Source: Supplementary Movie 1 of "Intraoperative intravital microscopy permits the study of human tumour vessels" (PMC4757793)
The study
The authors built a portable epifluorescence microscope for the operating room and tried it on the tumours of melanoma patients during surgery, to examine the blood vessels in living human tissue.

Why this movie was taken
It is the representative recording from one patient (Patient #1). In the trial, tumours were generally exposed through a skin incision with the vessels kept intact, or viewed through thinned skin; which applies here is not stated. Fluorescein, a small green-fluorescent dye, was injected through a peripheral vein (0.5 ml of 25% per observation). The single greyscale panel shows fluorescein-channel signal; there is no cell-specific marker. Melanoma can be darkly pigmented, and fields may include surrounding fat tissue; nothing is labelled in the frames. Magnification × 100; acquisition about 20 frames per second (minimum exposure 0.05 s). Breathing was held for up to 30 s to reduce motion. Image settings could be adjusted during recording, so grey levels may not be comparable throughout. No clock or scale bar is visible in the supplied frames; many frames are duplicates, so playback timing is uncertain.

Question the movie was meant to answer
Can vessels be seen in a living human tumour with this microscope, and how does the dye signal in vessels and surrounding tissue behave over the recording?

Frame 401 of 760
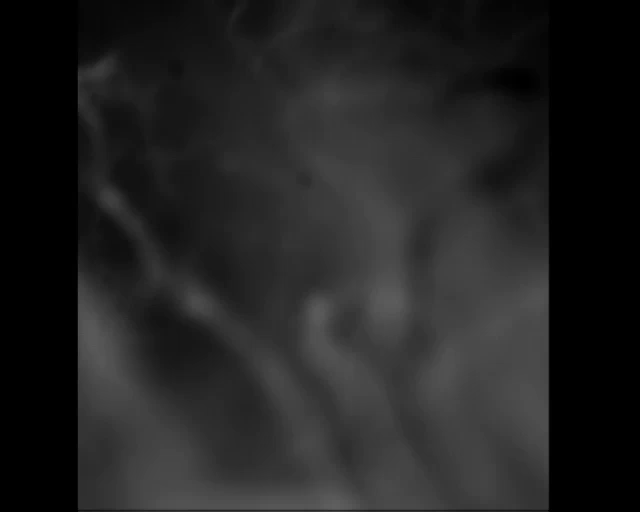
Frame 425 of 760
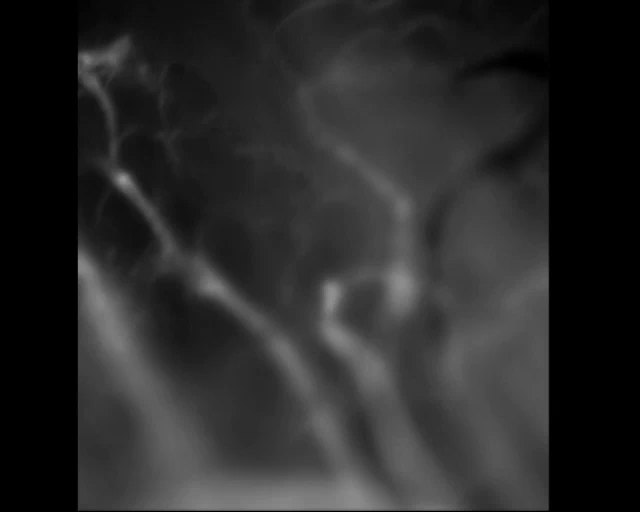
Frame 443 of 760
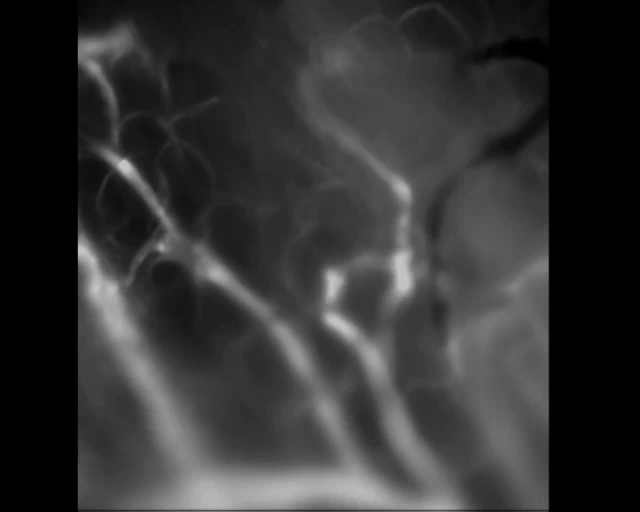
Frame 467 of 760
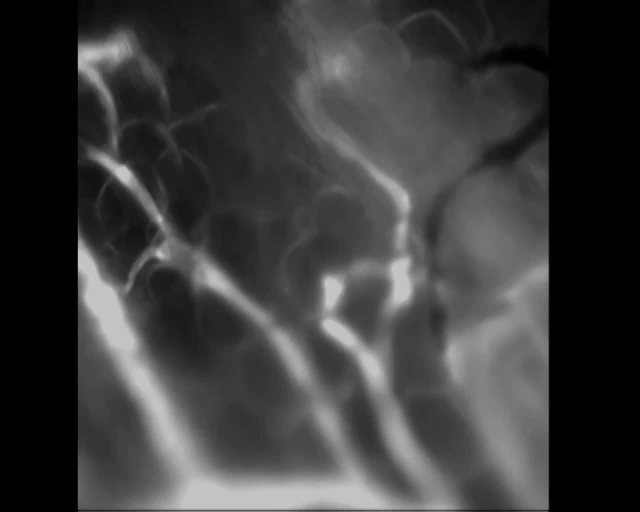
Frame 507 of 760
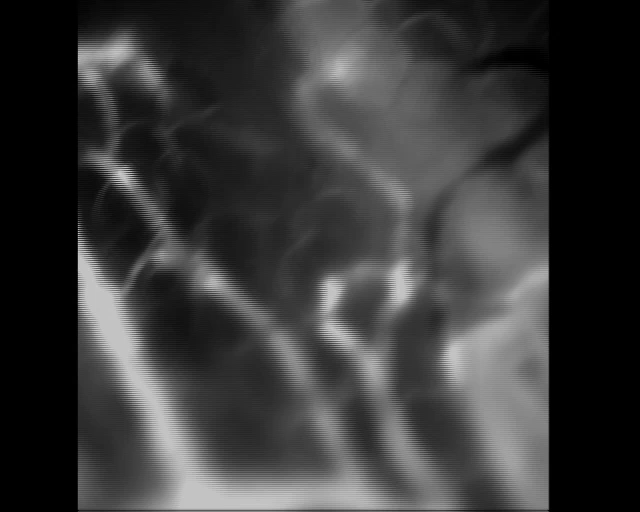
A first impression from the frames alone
The strand at the node fills, loses its dye and refills, as if its blood supply switched from the tortuous vessel to the slow vessel. Seen: the loop limb fills first (about 341-369). The strand then fills outward from it (about 390-425) and stays bright to about 477. It thins from the node outward (about 507-607) and is nearly absent around 607-653 while the loop stays visible. It returns from the node (about 694-759) only after the late dye front in the slow vessel arrives. Inference: early dyed blood came through the tortuous vessel. The strand was then fed mainly by still-undyed blood from the slow vessel, and later by that vessel's dyed blood. This would mean pressures at the node are nearly balanced, so small changes redirect flow, possibly reversing it in the loop limb, which later brightens from the node side. Depth changes overlap the fading, so the switch is not proven. The notes describe the fading and return but do not propose a change of source.

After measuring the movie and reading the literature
Two feeders trade shares at a vessel junction
At one vessel junction in one patient's tumour field, a small vessel was filled with dye from one feeder, then probably washed clear by undyed blood from a second feeder, and its first stretch brightened again once dye reached that second feeder.

Three vessels meet in this patient's tumour field: a loop limb that receives dye early, a slow vessel that receives it late, and a strand along a bright lobule. This is one junction, one patient and one fill-washout-refill sequence.

The decisive test for reversal, red-cell direction in the limb before and after, could not be made: no gaps are trackable there. Strand direction before frame 500 is also unmeasurable. Matching single gaps across the node was weak, 3 of 4 against a chance mean of 1.4 and maximum of 4.

The brightness sequence is nevertheless real. The limb brightens before the strand. Strand contrast falls from 82 to 10 between frames 467 and 597, while the nearby loop arch falls only from 53 to 35. It returns in the first part of the strand, reaching 51 at frame 719, as dye comes down the slow vessel. A fixed crease stays sharp through the washout, so defocus is unlikely to cause it. Gain changes at frames 497-531 disturb levels, but the ratio was falling before and kept falling after.

Motion supports the slow vessel as the later source. Its gaps travel towards the node in all seven epochs, including long before dye reaches it; strand gaps travel away in the three epochs after frame 545. Their speeds rise and fall together, over about three cycles. Gap patterns correlate across the node (r about 0.75), though the strand appears 8-11 frames early if the mean slow-vessel speed is used. The slow vessel accelerates near the node, from 2.1 to 5.0 px per frame, matching the strand, which plausibly explains the offset; I checked this afterwards. Near-node lags are positive but erratic. A common pressure driving both vessels could add to the correlation.

So the strand very probably changed its main source (0.82). It was not a switch: the slow vessel pushed undyed blood into the node throughout, and the shares changed. That is ordinary behaviour for a converging junction, made visible by different dye arrival times.

Limb reversal is an even bet. In its top 42 px, the early rise runs towards the node and the late rise away from it. But five of eight early positions rise at the same frame, the late order breaks down further along, and focus improves meanwhile.

All four source figures were viewed; Fig. 2a shows only the strand-bright phase, and the passages read do not report the change. The other three movies cannot test it. The nearest paper opened is a model of redundant vessels. What moves the flow, whether breathing, surgery or tumour, is untested.

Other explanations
1. Focus change hides the strand. Against: fixed crease keeps about 0.8-0.95 of maximum sharpness at f535-600 during the loss and moving gaps are resolved. For: sharpness dips f615-680 and recovers during refill. Main cause 5%.
2. Gain change f497-531. Loss relative to the arch starts before and continues after; but clipping and saturation distort levels. 4%.
3. Limb's own dye bolus passing, without change of source. Arch and blob fall only modestly. 5%.
4. Two overlapping vessels at different depths. Registered positions coincide and patterns correlate across the node; not excluded, especially in the limb. 8%; others or mixtures make up the rest.
5. For the limb alone: dye creeping into a near-stagnant limb, blur from the brighter node, or sharpening focus: 50% against reversal.
6. Cause of speed swings (breathing, breath-hold, injection, vasomotion, handling): untested; balanced pressures are inferred.

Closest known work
PMC9270315 (opened by passages) is nearest: a mathematical three-node network where flux in a redundant vessel can change direction and oscillate, proposed for tumours and citing in vivo oscillation (Kimura 1996). Same kind of behaviour; it is theory, and this movie does not test its mechanism.
PMC4757793 (source, opened): same movie, not reported.
PMC7925603 and PMC10130404 (opened by keyword): later human series; no reversal or source change found.
PMC2033835 (abstract only): mouse tumour microregions with at least twofold red-cell flux changes in an hour; no vessel routing.
PMC8426228 (abstract only): first-pass dye imaging in xenografts.
From general knowledge, reversal in animal microvessels is long known. Left as new: one human example in which different dye arrival times mark changing feeder shares; the search was limited to open papers.

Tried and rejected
Gap direction in both limbs and trunk: incoherent or motion-bound, though the same measure works in the slow vessel and late strand. Strand direction before f500: null. Event matching across the node: weak. Fixed-lag correlation across the node: r 0.3-0.6 with lags of 2-48 frames, not monotonic. Washout order by level: not graded. Late limb order beyond 42 px: not monotonic. Global sharpness trace spoiled by blank frames. First registration script failed. Absolute speeds not given.

